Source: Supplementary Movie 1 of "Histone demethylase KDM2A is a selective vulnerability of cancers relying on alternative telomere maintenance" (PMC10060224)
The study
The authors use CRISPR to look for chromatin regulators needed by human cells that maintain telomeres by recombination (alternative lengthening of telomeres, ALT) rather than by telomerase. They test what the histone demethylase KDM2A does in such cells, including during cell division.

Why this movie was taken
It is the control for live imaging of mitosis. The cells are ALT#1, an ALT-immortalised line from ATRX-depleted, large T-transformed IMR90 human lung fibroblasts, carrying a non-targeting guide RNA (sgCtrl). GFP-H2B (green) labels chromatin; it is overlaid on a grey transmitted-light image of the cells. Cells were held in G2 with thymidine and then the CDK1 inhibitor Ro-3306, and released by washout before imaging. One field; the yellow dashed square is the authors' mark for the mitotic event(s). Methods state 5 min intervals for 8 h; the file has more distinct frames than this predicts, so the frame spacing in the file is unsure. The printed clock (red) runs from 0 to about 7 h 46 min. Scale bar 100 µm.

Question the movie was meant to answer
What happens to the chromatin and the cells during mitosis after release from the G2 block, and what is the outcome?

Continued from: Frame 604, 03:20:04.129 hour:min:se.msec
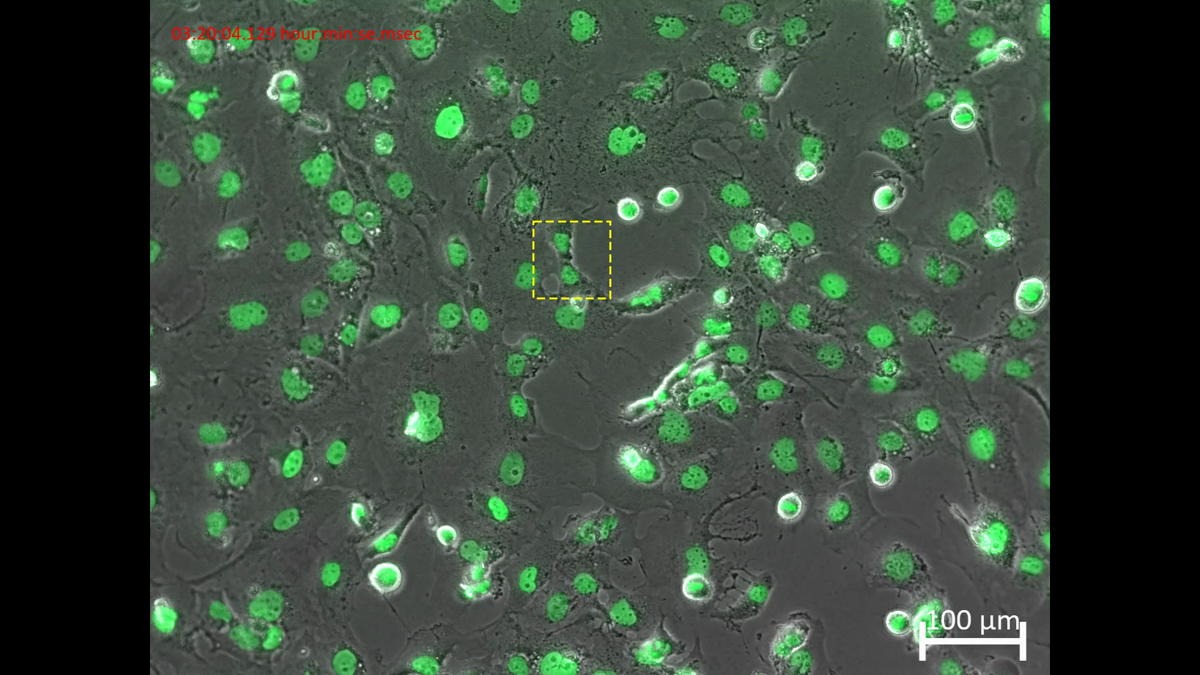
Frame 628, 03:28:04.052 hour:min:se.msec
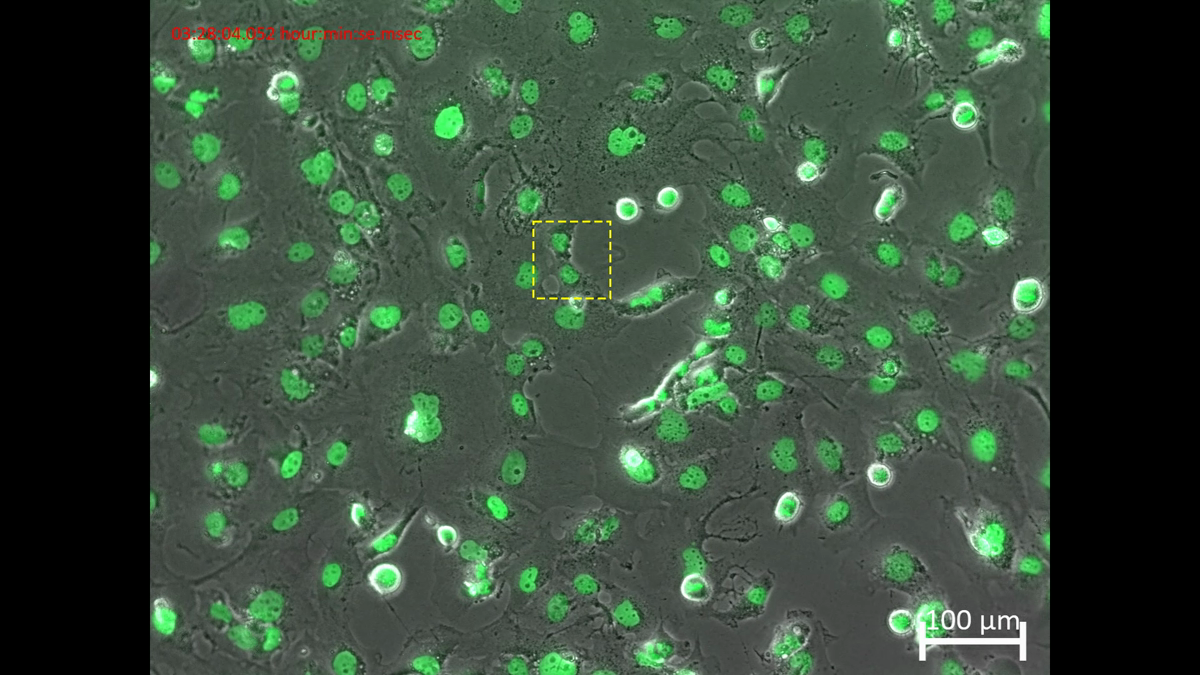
APC/C has probably just fired in two late cells. The one toward the upper right holds one compact H2B mass at 3:20, shows two touching chromatin groups by about 3:24, and then lengthens into a peanut shape. This fits anaphase: separase frees the sisters, the spindle elongates, and RhoA-driven actomyosin begins to furrow the middle. The groups still touch at 3:28, so a bridge or laggard cannot be told from simple early separation. At lower right, a cell with a bar-like H2B band at 3:20 has two parallel bands about 9 µm apart by 3:28, supporting a metaphase plate that has just split.

Another sphere toward the upper right keeps a bar-like H2B band, consistent with a plate still awaiting APC/C. The large sphere at the right edge keeps irregular chromatin and does not divide, nor do the two beside the square. Near the top right, the cell pulling in stays tapered and tethered, but its H2B shrinks from about 330 to 190 µm² in eight minutes while brightening. Such compaction favours mitotic entry over migratory retraction.

The squared cell's daughters stay separate, each with one H2B mass, without visible regression. Abscission remains unresolved.

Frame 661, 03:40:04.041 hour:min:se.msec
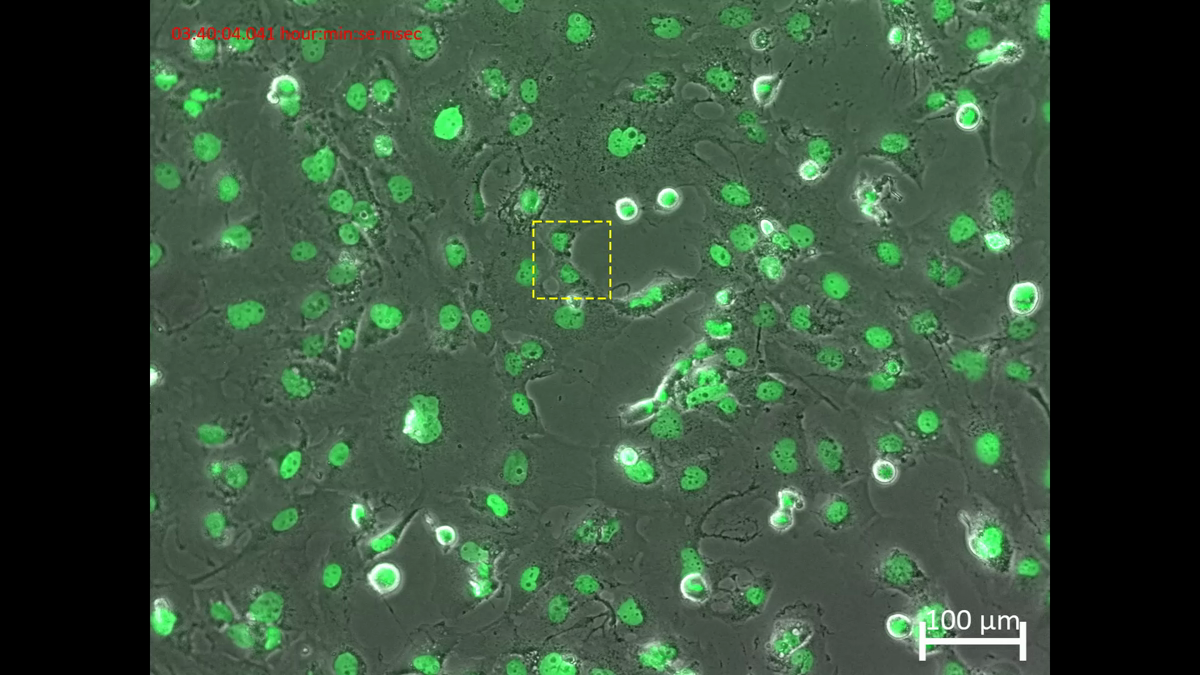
APC/C's probable firing in the upper-right cell has now led to full cleavage. Its H2B becomes two groups about 16 µm apart in two round daughters by 3:32 to 3:34, so the earlier contact did not block segregation, though a fine bridge could still be missed. The daughters then bleb and by 3:40 collapse into a ragged, flattening pair whose H2B patches are drawn back to about 11 µm. Cleavage before blebbing favours turbulent cortical relaxation as RhoA contractility is redistributed, but apoptosis, missegregation or furrow regression remain possible. This sequence lends some support to the post-cytokinetic reading of the ragged cluster near the bottom.

The lower-right cell runs the same course: its two H2B bands move toward both ends, reaching about 17 µm, and a furrow pinches it into two blebbing lobes. Abscission is not resolved.

The tapered cell near the top right rounds further, and its H2B narrows to a compact bar, plausibly a metaphase plate forming; it keeps its tail. Below the square, the flat daughters' nuclei drift back together, so these sisters are no longer moving apart. The two spheres beside the square and the large right-edge sphere remain undivided, and the squared cell's daughters are unchanged.

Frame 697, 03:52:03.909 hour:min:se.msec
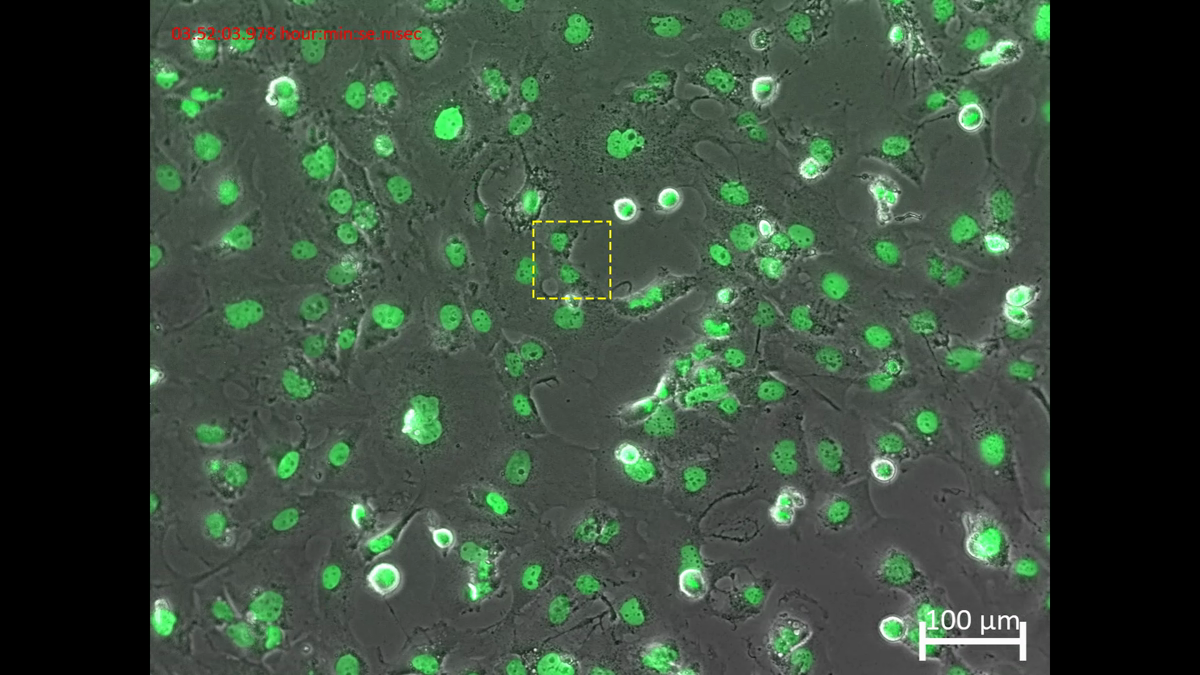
APC/C has probably now fired in the large sphere at the right edge, about two hours after it rounded around the merged chromatin of two nuclei. It lengthens and notches from about 3:46, and by 3:52 is two rounded lobes, each with H2B. Its long rounding was thus a slow mitosis, consistent with a spindle checkpoint holding APC/C while an unusually large chromosome set attached, though premature exit is possible. The two H2B masses look unequal; a tilted division could cause that, but extra centrosomes in a formerly binucleate cell would also favour uneven segregation.

The ragged upper-right pair draws in from its spread outline, leaving two clearer H2B masses and a thin trailing strand. That favours two blebbing daughters over fragmenting chromatin, without excluding death. The lower-right pair keeps blebbing and becomes more compact.

The tapered cell near the top right loses most of its tail and rounds around a bar-shaped H2B mass, plausibly a metaphase plate seen edge-on. The two spheres beside the square remain undivided, but their H2B is also oval to bar-like, favouring mitotic arrest over non-mitotic rounding. The squared cell's daughters are unchanged.

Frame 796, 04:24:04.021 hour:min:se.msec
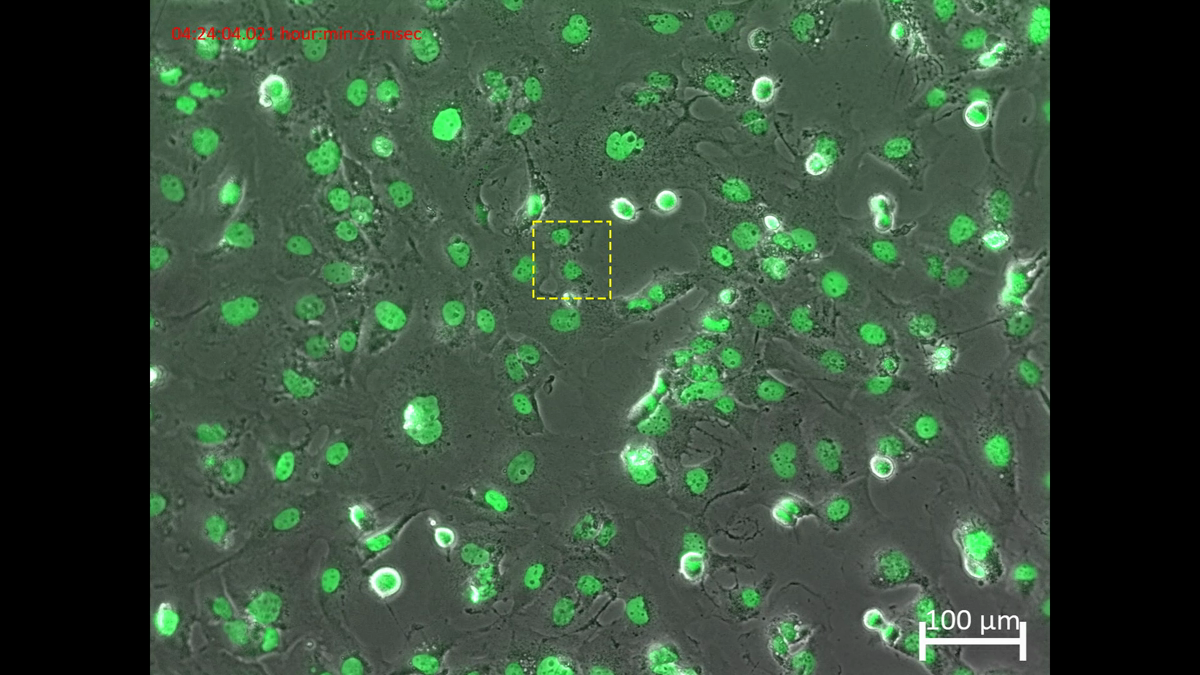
Late divisions are still completing, and one flat cell has collapsed in a way that looks more like death than mitosis. That cell, to the right of centre, contracts within about four minutes into a ragged, refractile body on radiating strands, and its H2B becomes bright and clumped. It never forms a smooth sphere, so apoptotic actomyosin contraction with chromatin compaction is likely, though abnormal mitotic entry remains possible.

Near the scale bar, a sphere splits its H2B at about 4:18 to 4:20, and a furrow follows. A thin H2B strand still joins the two masses when they are about 19 µm apart at 4:24. This is probably a chromatin bridge from unresolved or fused sisters; in telomere-deficient epithelial cells such bridges can abort cytokinesis (PMC3343085).

The right-edge daughters bleb, then draw out along the substrate, supporting mitotic exit. The lower-right pair compacts, then pushes a process toward its neighbour, and the upper-right pair pulls into two joined lobes; abscission is unproven in all three. In the spindle-shaped pair beside the square, two nuclei are now distinct, so its earlier single mass was two touching nuclei. The two spheres beside the square remain undivided, although one becomes oval. The squared cell's daughters stay flat, with separate nuclei.

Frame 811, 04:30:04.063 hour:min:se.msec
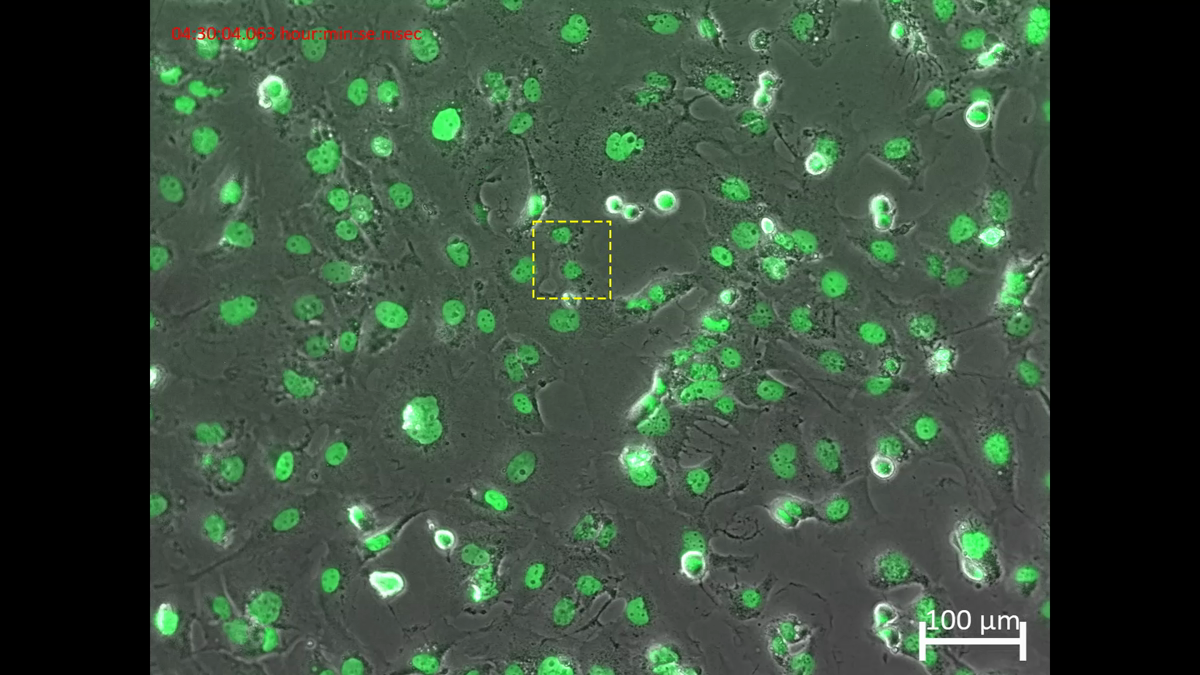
The spindle checkpoint has probably released APC/C in one of the two spheres beside the square, about three hours after it rounded. It lengthens, notches, and within about six minutes is two small round bodies, each with H2B, fitting anaphase and furrowing. This corrects my leaning toward prolonged arrest or non-mitotic rounding for that cell: it was a very slow mitosis that could still divide. Its partner stays spherical with one mass, so its state remains open.

The formerly tapered cell near the top right also divides, confirming its retraction as mitotic entry. Its bar-like H2B splits at about 4:26, but at 4:30 a distinct H2B strand still connects two masses about 16 µm apart, as expected of an anaphase chromatin bridge. At lower left, a large sphere loses its round outline and stretches without a clear H2B split, consistent with early anaphase or cortical blebbing.

The pair near the scale bar starts to bleb, and its two H2B masses swing back from about 19 to 14 µm apart, so its bridge may be opposing separation. The lower-right pair loses refractility and shows two elongated H2B bodies, strengthening the two-daughter reading. The collapsed cell right of centre stays ragged and clumped, still favouring death, and the squared cell's daughters are unchanged.

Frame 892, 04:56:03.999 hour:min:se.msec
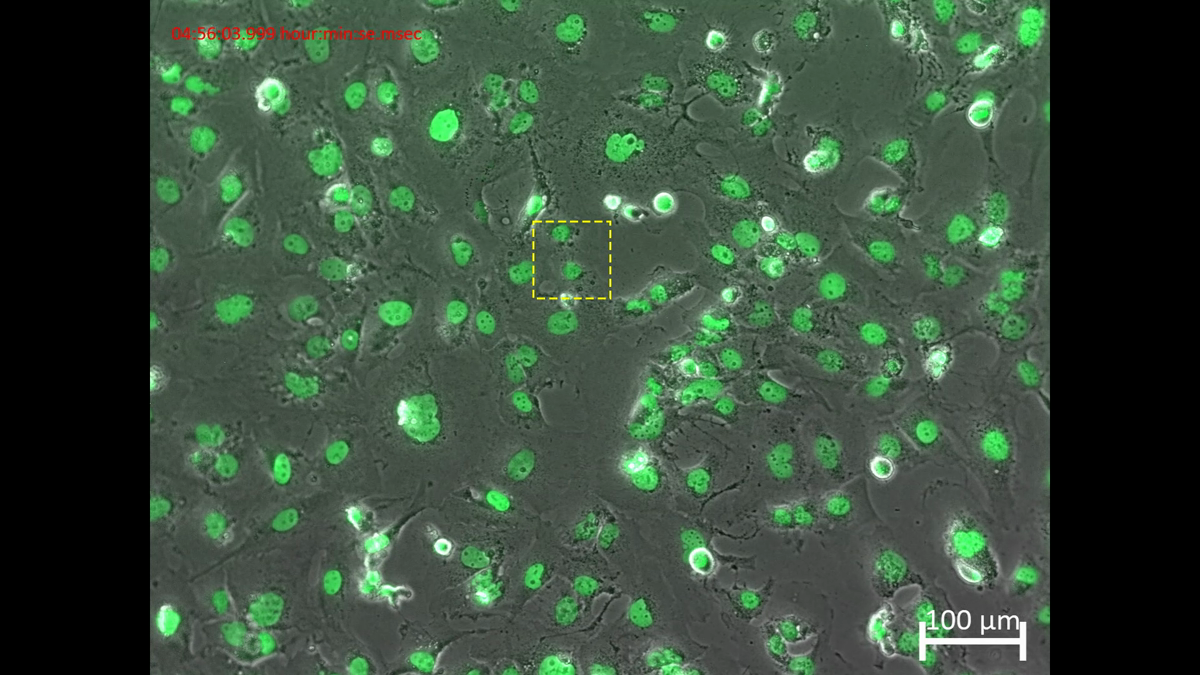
The large lower-left sphere is probably undergoing a multipolar division. At 4:34 to 4:36 its body is three refractile lobes, with H2B in at least two and apparently all three. By 4:40 the lobes are drawn into branched processes around three H2B bodies that stay close together, so it is unclear whether three daughters separated or the furrows are failing. Extra centrosomes in a polyploid cell would explain this, and the cell entered mitosis with an unusually large nucleus; spindle poles are not labelled.

Two bridged divisions take different courses. Near the scale bar the two H2B masses, once 19 µm apart, are under 7 µm apart by 4:38 and no longer resolve reliably from 4:42, fitting furrow regression around a chromatin bridge. In the top-right pair the H2B strand persists to about 4:40 while the body stretches.

The right-edge cell's H2B now forms three bodies rather than two, which suggests unequal or multipolar segregation. The lower-right pair flattens with two softer bodies, consistent with decondensation. The newly split pair beside the square becomes unequal, one body round and the other elongated; its neighbour stays undivided. A tapered cell near the top and a flat cell to the upper left also round up. The collapsed cell remains clumped, and the squared cell's daughters are unchanged.

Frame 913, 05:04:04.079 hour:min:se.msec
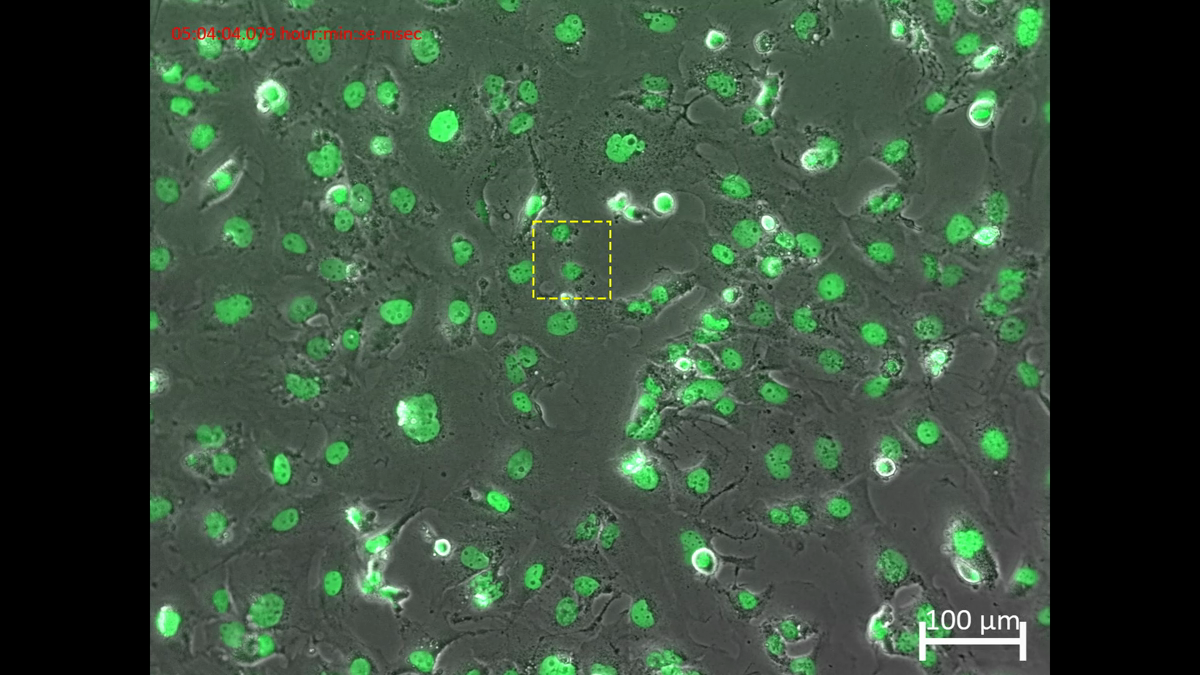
Entry into mitosis is probably still reaching stragglers five hours after washout. At the upper left, a flat, elongated cell pulls its sides in within about four minutes, becomes a refractile spindle shape and then narrows further. Its nucleus shrinks into a brighter, more compact H2B mass, at a background haze similar to that at the start. Contraction together with chromatin compaction fits CDK1-driven rounding and early condensation, but the ends stay tethered and no chromosomes are resolved, so migratory retraction remains possible. A cell this late was probably not yet in G2 at washout, or was slow to commit.

In the pair beside the square, the round daughter loses its smooth outline, turns lobed and draws against its elongated sister. This suggests that both are now in the post-cytokinetic blebbing phase, offset by minutes. The neighbouring sphere keeps its single mass. The branched lower-left cell shifts its processes but keeps three H2B bodies clustered together, with a small fragment beside one of them, perhaps chromatin left out of the main masses. The squared cell's daughters stay flat and are now almost 40 µm apart.

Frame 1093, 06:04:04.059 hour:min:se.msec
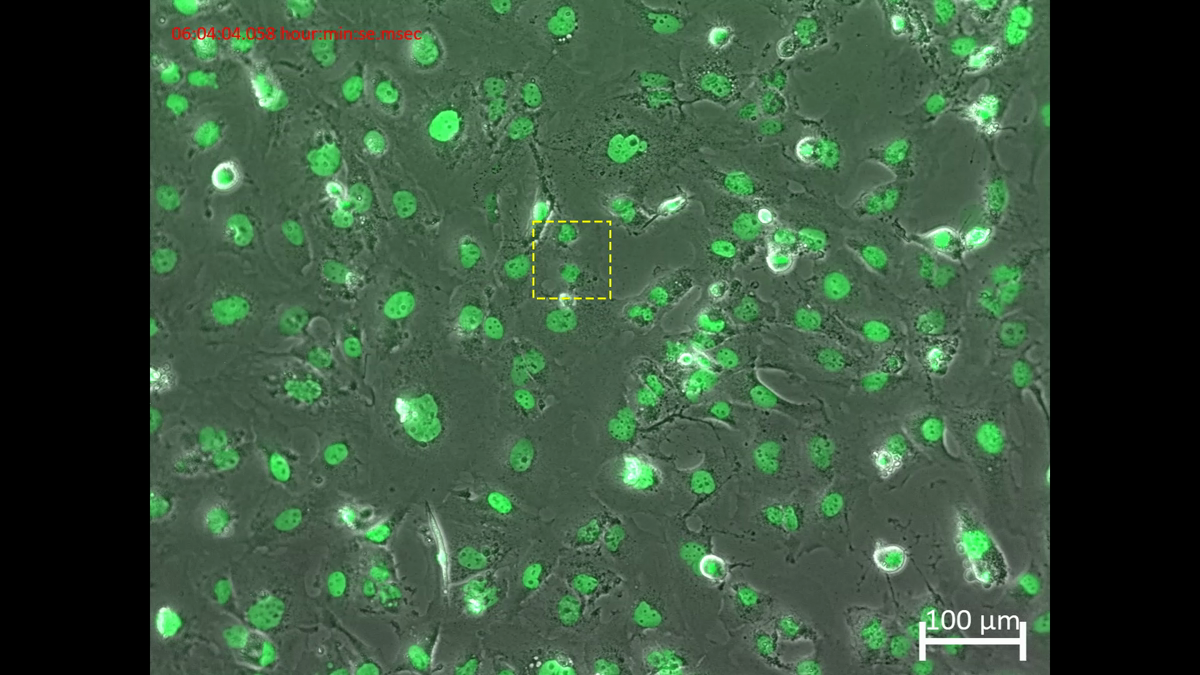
CDK1-driven entry is clearly still reaching late cells. The upper-left spindle-shaped cell becomes nearly spherical with one compact H2B mass, replacing my migratory-retraction alternative with likely mitotic entry. A flat cell above the scale bar, with nucleoli visible at 5:04, rounds by about 5:34 around condensing chromatin. To the right of the square another cell becomes spherical; its H2B ends as a bar, probably a metaphase plate awaiting APC/C.

Several exits look faulty. The three-lobed lower-left cell flattens with three clustered main H2B bodies and small fragments, as in a multinucleate cell with micronuclei. The scale-bar cell flattens around one bilobed H2B mass, supporting furrow regression after its bridge. The split pair beside the square settles with two touching nuclei, so daughters and a binucleate cell cannot be told apart. In contrast, the bridged top-right cell ends as two separate, curved nuclei.

The undivided sphere beside the square shrinks, then re-elongates by about 5:44 without a visible cleft; slippage, death or non-mitotic rounding are possible. A small lower-left sphere stretches likewise. At lower right, a sphere round since about 0:40 and never seen to divide starts blebbing by 5:08 and never respreads, favouring apoptosis after prolonged mitotic arrest. The squared cell's daughters remain flat, each with one nucleus.

